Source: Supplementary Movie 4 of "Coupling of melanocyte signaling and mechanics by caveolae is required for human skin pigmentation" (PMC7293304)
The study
The authors examine caveolae (small cup-shaped plasma membrane invaginations) in normal human epidermal melanocytes. They deplete the caveolar protein caveolin-1 with siRNA and examine signalling, cell shape, contacts with keratinocytes and pigment.

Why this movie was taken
It is the control condition. Primary human melanocytes treated with non-targeting siRNA (siCtrl) were co-cultured with untreated primary human keratinocytes for 14 h before imaging. Transmitted light, no fluorescent marker, 40x dry objective, one image every 5 min for 240 min (49 frames); the printed clock runs from 00:00 to 04:00 (h:min). Two panels appear to show the same field: left with drawn outlines, melanocyte in yellow and keratinocytes in green; right without outlines. Not every cell in the field is outlined. Scale bar 25 µm. A companion movie shows melanocytes treated with caveolin-1 siRNA.

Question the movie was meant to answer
How does a control melanocyte's shape behave over time in the presence of keratinocytes, and what contacts, if any, occur between the two cell types and for how long?

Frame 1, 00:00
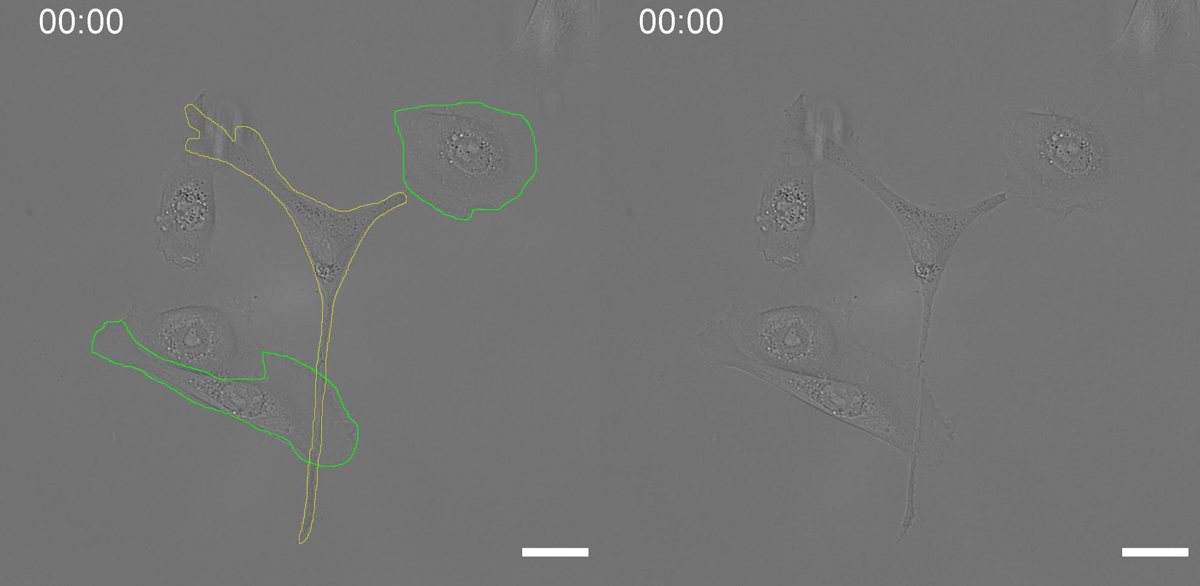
A human epidermal melanocyte shares the dish with keratinocytes, a sparse version of the skin's pigment unit. In epidermis, one melanocyte extends dendrites among many keratinocytes, moves melanosomes outward along microtubules and actin, and hands pigment over at contact sites (PMC3425493). Keratinocytes in turn secrete factors that promote dendrite growth and pigment production. Caveolae, which need caveolin-1, can buffer membrane tension and organise signalling, so they could influence how dendrites form and hold. This siCtrl cell should retain its caveolin-1 and sets the baseline for shape change and contact.

After 14 h of co-culture, the melanocyte is already polarised into three processes: a broad one with a forked end, a short one, and a slender dendrite reaching roughly 100 µm from the cell body. That dendrite crosses the thin lamella of the lower outlined keratinocyte and continues past it, so the two cells overlap, though transmitted light cannot show which lies on top or whether they adhere. The short process ends about 2 µm short of the other outlined keratinocyte, which is flat and well spread. An unoutlined, granule-rich neighbour, probably also a keratinocyte, touches the underside of the forked process through fine strands, so each process already lies at or very near a neighbour. Dark granules, probably including melanosomes, dot the melanocyte's body and processes, with a coarser cluster beside the nucleus near the long dendrite. One frame cannot tell whether these processes are growing, retracting or stable, nor whether pigment is being transferred.

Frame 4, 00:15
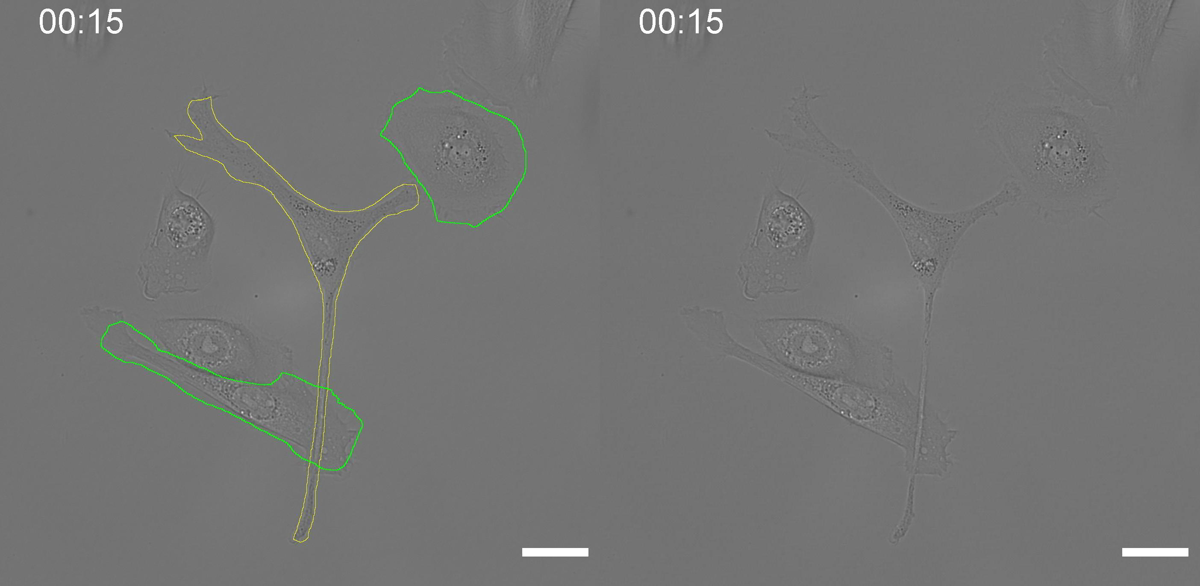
The melanocyte holds its three-process architecture and remodels mainly at the tips, while the keratinocytes do most of the moving. Its long dendrite keeps its length and its splayed foot stays on the dish beyond the lower keratinocyte, even as that cell's nucleus shifts about 5 µm toward it. Yet the shaft roughly doubles in refractile contrast where it crosses that keratinocyte, while its other stretches change little. This suggests that the shaft is beginning to round up, and perhaps lift, just there. The short process advances gradually by roughly 4 µm and its tip broadens, consistent with actin-driven protrusion. It meets the upper keratinocyte's margin, where the local corner has drawn back slightly while the upper part of the same edge pushes out. Apposition begins here, but adhesion is unproven. The forked process also reshapes, with its two prongs spreading, although floating debris had partly hidden it earlier.

The unoutlined granular neighbour, probably a keratinocyte, breaks its contact with the forked process, trailing fine fibres that look like retraction fibres, and spreads a lamella in the opposite direction, moving at about 0.5 µm/min. The granule cluster stays beside the nucleus, and no pigment transfer is discernible.

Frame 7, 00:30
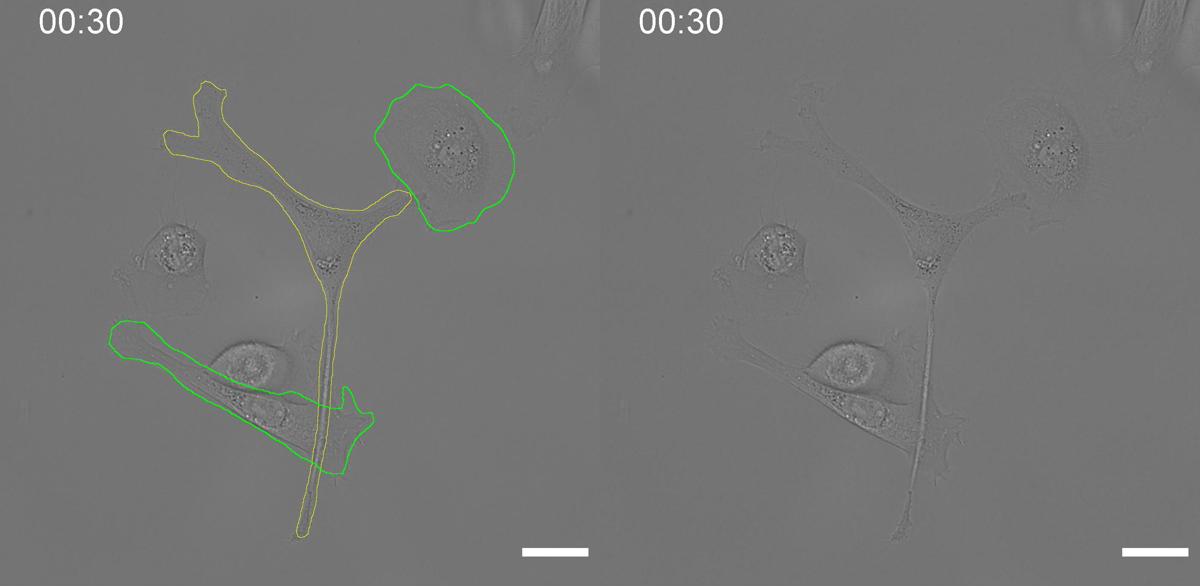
The melanocyte's long dendrite changes state along its shaft, while its short process slides into overlap with a keratinocyte. Between the cell body and the lower keratinocyte, the shaft's refractile contrast rises about threefold from 00:15 to 00:30, after the stretch that crosses that cell. The splayed foot keeps its place, so length barely changes. This suggests a flat shaft rounding up into a taut cable, probably lifting from the dish and held at its ends.

The short process pushes forward a few micrometres and broadens against the upper keratinocyte by 00:20. Its dark, ruffled tip then stays in place while that keratinocyte's nucleus moves about 3 µm nearer and its margin spreads past the tip. The two cells therefore overlap by a few micrometres, although which lies on top is unknown.

Both prongs of the forked process lengthen by about 4–6 µm, probably through actin-driven protrusion.

The lower keratinocyte advances its spiky front beyond the dendrite and pulls in its rear. An unoutlined neighbour, probably also a keratinocyte, glides along that cell at about 1 µm/min while its body becomes more compact. Its thin lamella now reaches close to the dendrite shaft, a possible second contact there. The melanocyte's granule cluster stays beside the nucleus.

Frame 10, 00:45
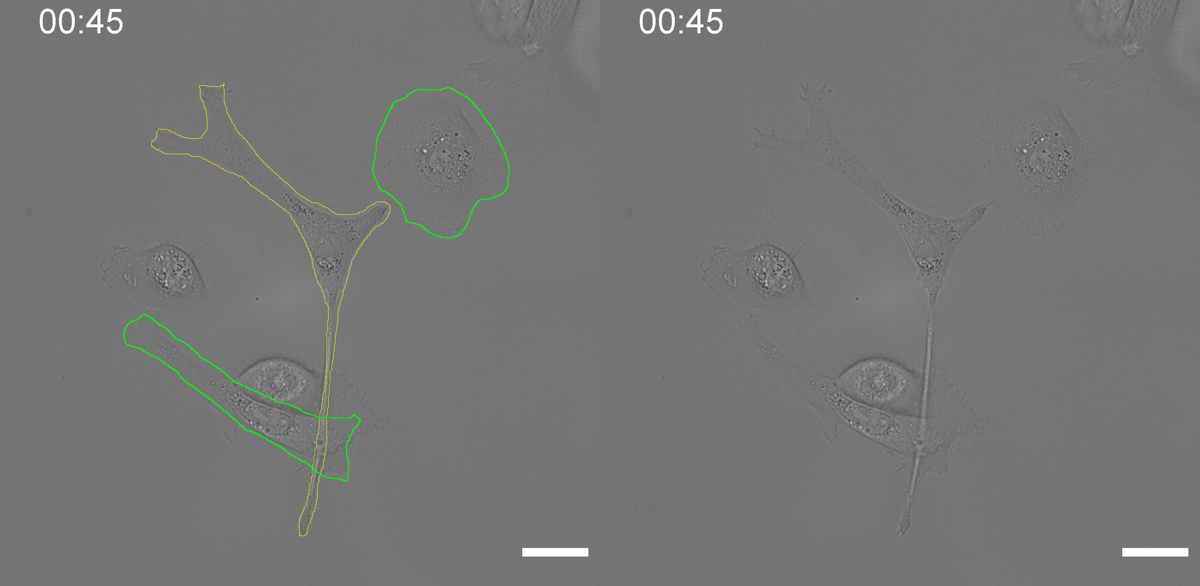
The melanocyte probes the upper keratinocyte with a transient finger and then pulls most of the process back, leaving a thread between the two cells. At 00:35 the short process narrows into a dark finger reaching about 12 µm inside that keratinocyte's margin. By 00:40 the finger is gone and the tip has dropped back about 14 µm, with a further few micrometres by 00:45. The keratinocyte's nucleus shifts about 4 µm toward the melanocyte meanwhile. A fine strand still spans the small gap at 00:45, so contact is reduced to a tether. Known melanosome transfer can involve melanocyte filopodia lying over a keratinocyte before withdrawing (PMC3425493), but no pigment is seen to pass here. Actomyosin contraction or weakened tip adhesion could drive the withdrawal. The forked process shows no matching retreat: its lateral prong gains roughly 4 µm and the other prong's end stays spread.

Along the long dendrite, crowding and strain both increase. The compact unoutlined neighbour glides about 13 µm in 15 min until its body abuts the shaft, and its lamella spreads past it, strengthening the earlier suggestion of a second contact. The shaft stays straight and strongly refractile, now also beyond the lower keratinocyte, while its once-splayed foot narrows. It is probably under tension on a shrinking distal anchorage.

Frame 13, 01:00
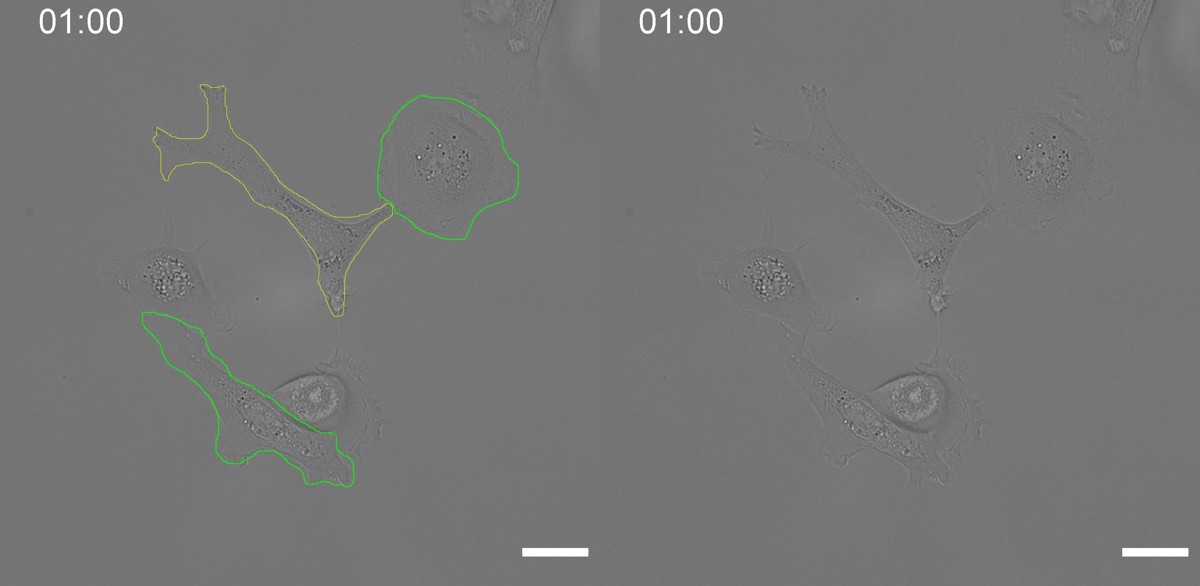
The melanocyte abruptly loses its long dendrite and, with it, the overlap with the lower keratinocyte and its compact neighbour. The tip draws back only about 6 µm by 00:50, its foot shrinking to a point with a trailing fibre. It then recoils roughly 60 µm by 00:55 and another 18 µm or so by 01:00, leaving a blunt, swollen stump. No severed piece remains visible on the keratinocytes, so this looks like retraction. The slow-fast-slow course, after half an hour as a taut, rounded shaft, suggests that distal adhesion failed and stored tension, probably with actomyosin contraction, pulled the shaft in. A faint strand running from the stump to the compact keratinocyte is probably a retraction fibre. Keratinocyte crowding preceded release, but causation is unproven.

The other poles persist. The short process tapers and draws back, opening a gap of up to about 5 µm from the upper keratinocyte at 00:50, yet a fine strand keeps bridging it. The process then re-extends and meets that cell by 01:00, restoring apposition along what may be the same tether. The forked process keeps its length while its lateral prong broadens. The lower keratinocyte spreads a new lobe from its side.

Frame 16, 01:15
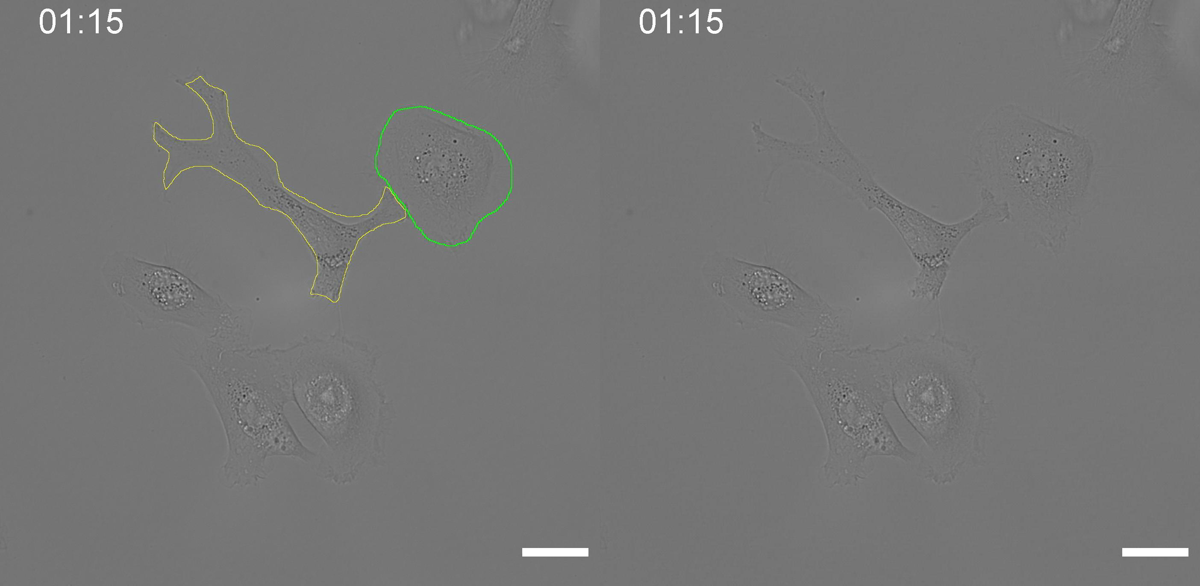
The melanocyte consolidates after losing its long dendrite: the stump gives up about 6 µm more, mostly by 01:10, and its swollen tip flattens into a squared end. This suggests that recoiled membrane and cytoplasm are being reabsorbed and a new adhesive edge is forming. A faint strand still runs from it toward the compact keratinocyte, supporting a retraction fibre, but no new dendrite follows it. The granules gather into a band across the stump's base.

The short process instead strengthens its contact, advancing about 5 µm and fanning from a narrow point into an edge roughly 12–14 µm wide against the upper keratinocyte. Broad actin-driven protrusion is likely; adhesion and pigment transfer remain unproven. One prong of the forked process also lengthens by about 5 µm.

Below, the formerly compact keratinocyte flattens and spreads, while the elongated one pulls in its long end and broadens. Their lamellae meet along a shared front as a gap opens between their rears, and a third neighbour, probably also a keratinocyte, reaches them with a thin lamella.

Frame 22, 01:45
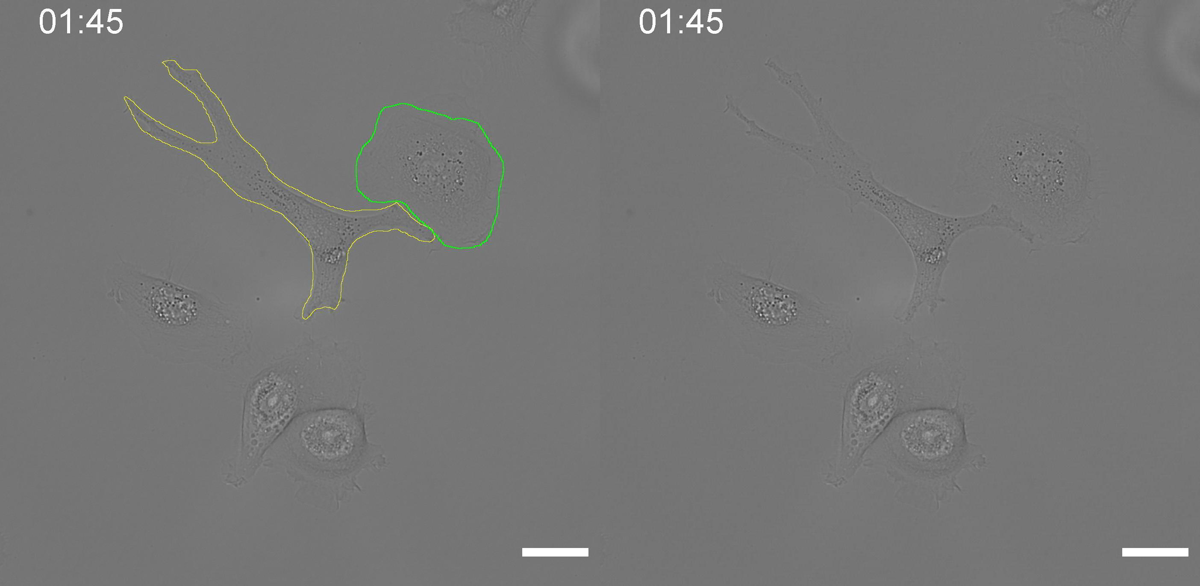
The melanocyte now extends at all three poles while lengthening its contact with the upper keratinocyte. Its short process advances about 13 µm along that cell's margin, increasing the apposed edge from roughly 13 to 20 µm. The keratinocyte's nucleus hardly moves, but its lamella spreads above the process as the margin between bends inward. The process may therefore be tracking the edge, though hidden overlap is possible and adhesion unproven.

Both forked prongs lengthen by about 14 µm and run more parallel. The lateral one exchanges its splayed end for a narrow tip by about 01:35, suggesting directional actin protrusion with microtubule support. The stump also regrows roughly 7 µm, mainly after 01:30, and forms a pointed corner by 01:40; its lost contacts are not visibly restored. The granule band gathers into a tighter cluster rather than following any tip.

Below, the two keratinocytes pull in their lamellae and separate their bodies, then bring them back together from 01:35 as more compact cells.

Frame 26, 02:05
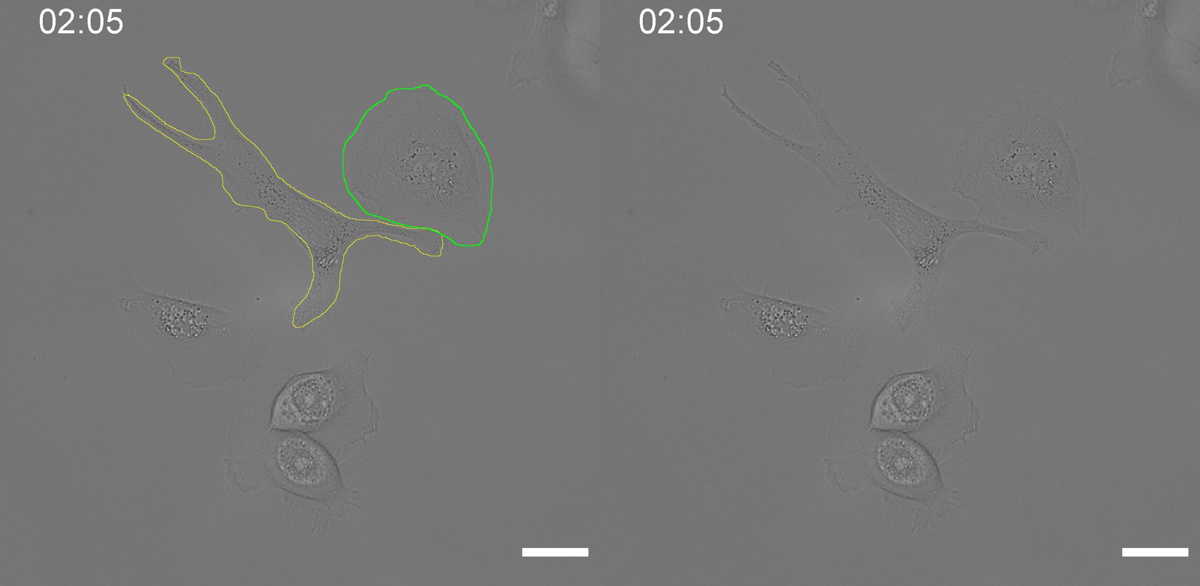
The melanocyte shifts from extending its tips to firming up its keratinocyte contact and protruding from its flank. Its short process advances only about 4–6 µm and becomes blunt, but its apposition with the upper keratinocyte lengthens to roughly 25 µm by 01:55 and then broadly holds, although a bay opens in the keratinocyte's margin near the melanocyte's body by 02:05. The process straightens as the keratinocyte margin loses its inward bend, so both cells help shape this border. That keratinocyte polarises away from the tip, advancing its upper edge about 7 µm and drawing in its far side, yet its lower corner stays put. Adhesion is possible but unproven.

By 01:55 a scalloped lamella with fine spikes widens the free flank, suggesting new actin-driven protrusion, while the forked prongs barely lengthen. The stump gains about 5 µm, narrowing into a curved tip without visible contact. The granule cluster stays central.

Below, the paired keratinocytes turn about 65° around each other while remaining in contact; the elongated one pulls in its tail and spreads a new lamella. Rotation is reported as the primary motion of paired human keratinocytes (cited in PMC6904747).

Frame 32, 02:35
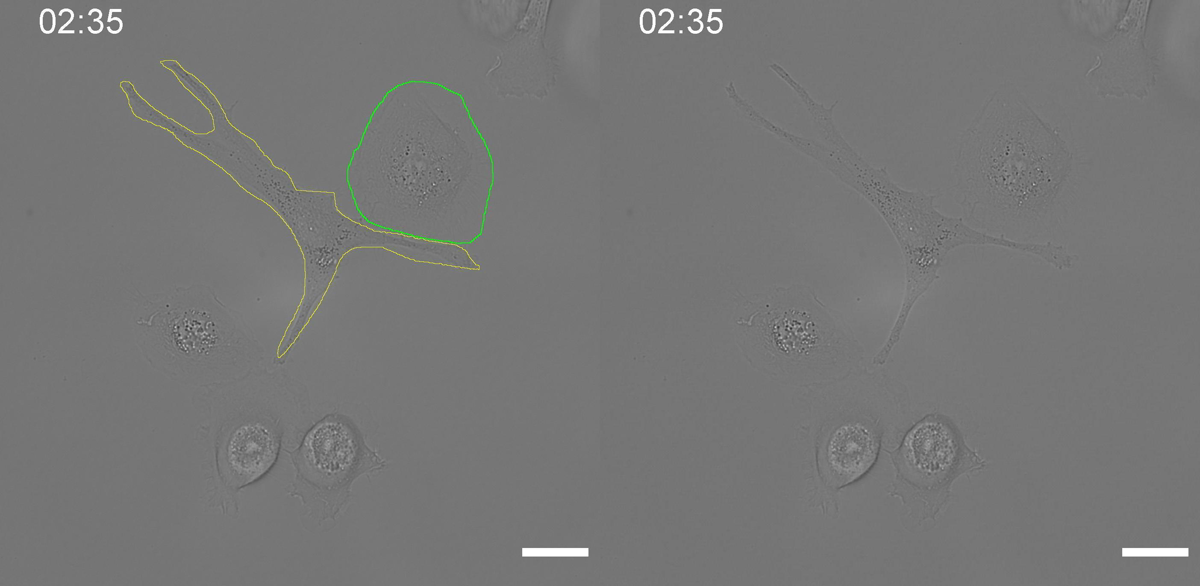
The melanocyte switches back to dendrite growth at two poles while extending its contact with the upper keratinocyte. The short process fans out ahead as a thin, ruffled tip by about 02:15, gaining roughly 9 µm, then pauses. Its thicker shaft fills in behind the ruffle, and the tip tapers and moves on after 02:30. Apposition lengthens from about 25 to 40 µm, and the tip draws level with the keratinocyte's nearly stationary lower corner. The process follows that border closely, which suggests contact guidance or adhesion, though neither is proven.

The stump also lengthens by about 13 µm, mostly after 02:20, and slims to about half its width. Fine ragged protrusions precede this growth, consistent with actin exploration followed by microtubule-supported consolidation into a new dendrite. By 02:35 its tip reaches the place where two lower keratinocytes' thin lamellae meet, so the melanocyte probably regains contact at the pole that lost it.

The free-flank lamella smooths away as another protrudes from the opposite flank toward the upper keratinocyte, stopping a few micrometres short. Protrusion has thus changed sides, while the fork and central granule cluster change little.

Below, the paired keratinocytes rotate about 75° further, then their bodies separate by 02:35. The formerly compact one spreads its lamella up toward the regrowing dendrite and the third neighbour.

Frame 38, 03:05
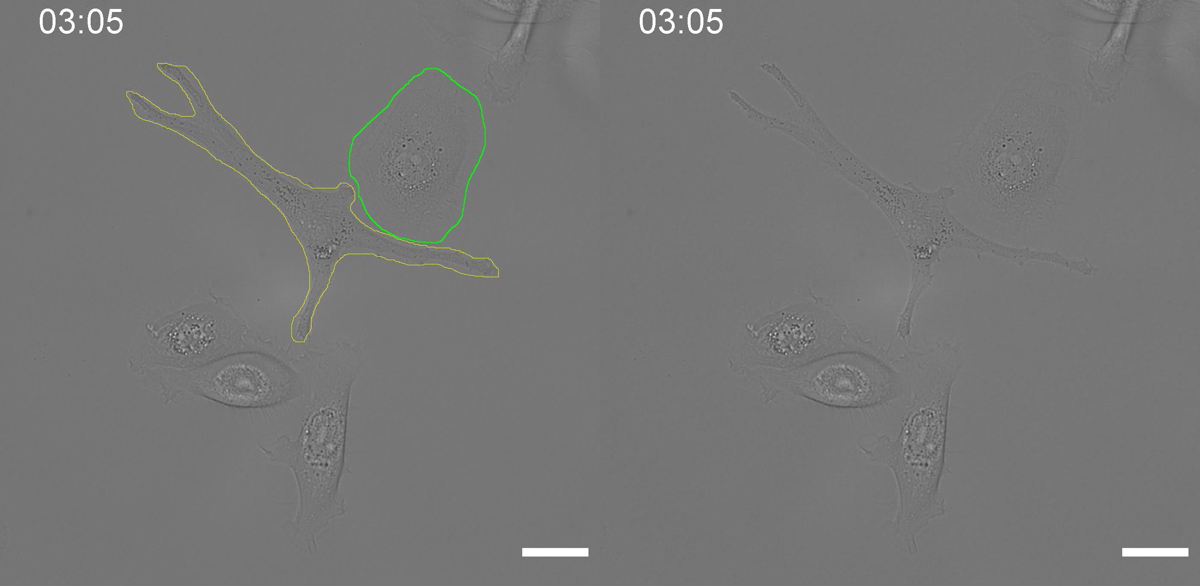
The melanocyte briefly regains and then releases contact at its regrown dendrite, and trades contact along its upper border for a second one nearby. The dendrite's spread tip holds through 02:50 against, and probably over, the thin lamellae of two lower keratinocytes: the third neighbour and the formerly compact cell. By 02:55 it lifts away, shortening by several micrometres and swinging sideways to end bluntly. Fine strands still run from it toward a keratinocyte lamella at 03:00–03:05. It was therefore not yet consolidated, and this contact lasted only about 15–20 min.

The short process grows another 7 µm or so, but apposition along its border with the upper keratinocyte falls from about 40 to 20–25 µm, because that cell draws in its lower corner, mainly after 02:45, while pushing its opposite edge outward. The process stays straight and continues into open space, so it does not need the border to extend, which weakens my contact-guidance reading. Meanwhile the flank protrusion narrows into a small hook that meets the keratinocyte by about 02:55 and remains apposed, perhaps an exploratory filopodium-like contact. The fork's crotch fills in by about 8 µm, probably as cytoplasm spreads between the prongs.

Below, the formerly compact keratinocyte travels about 25 µm to join the third neighbour, fastest after 02:55. Its former partner elongates, bringing its lamella close to the shortened dendrite.

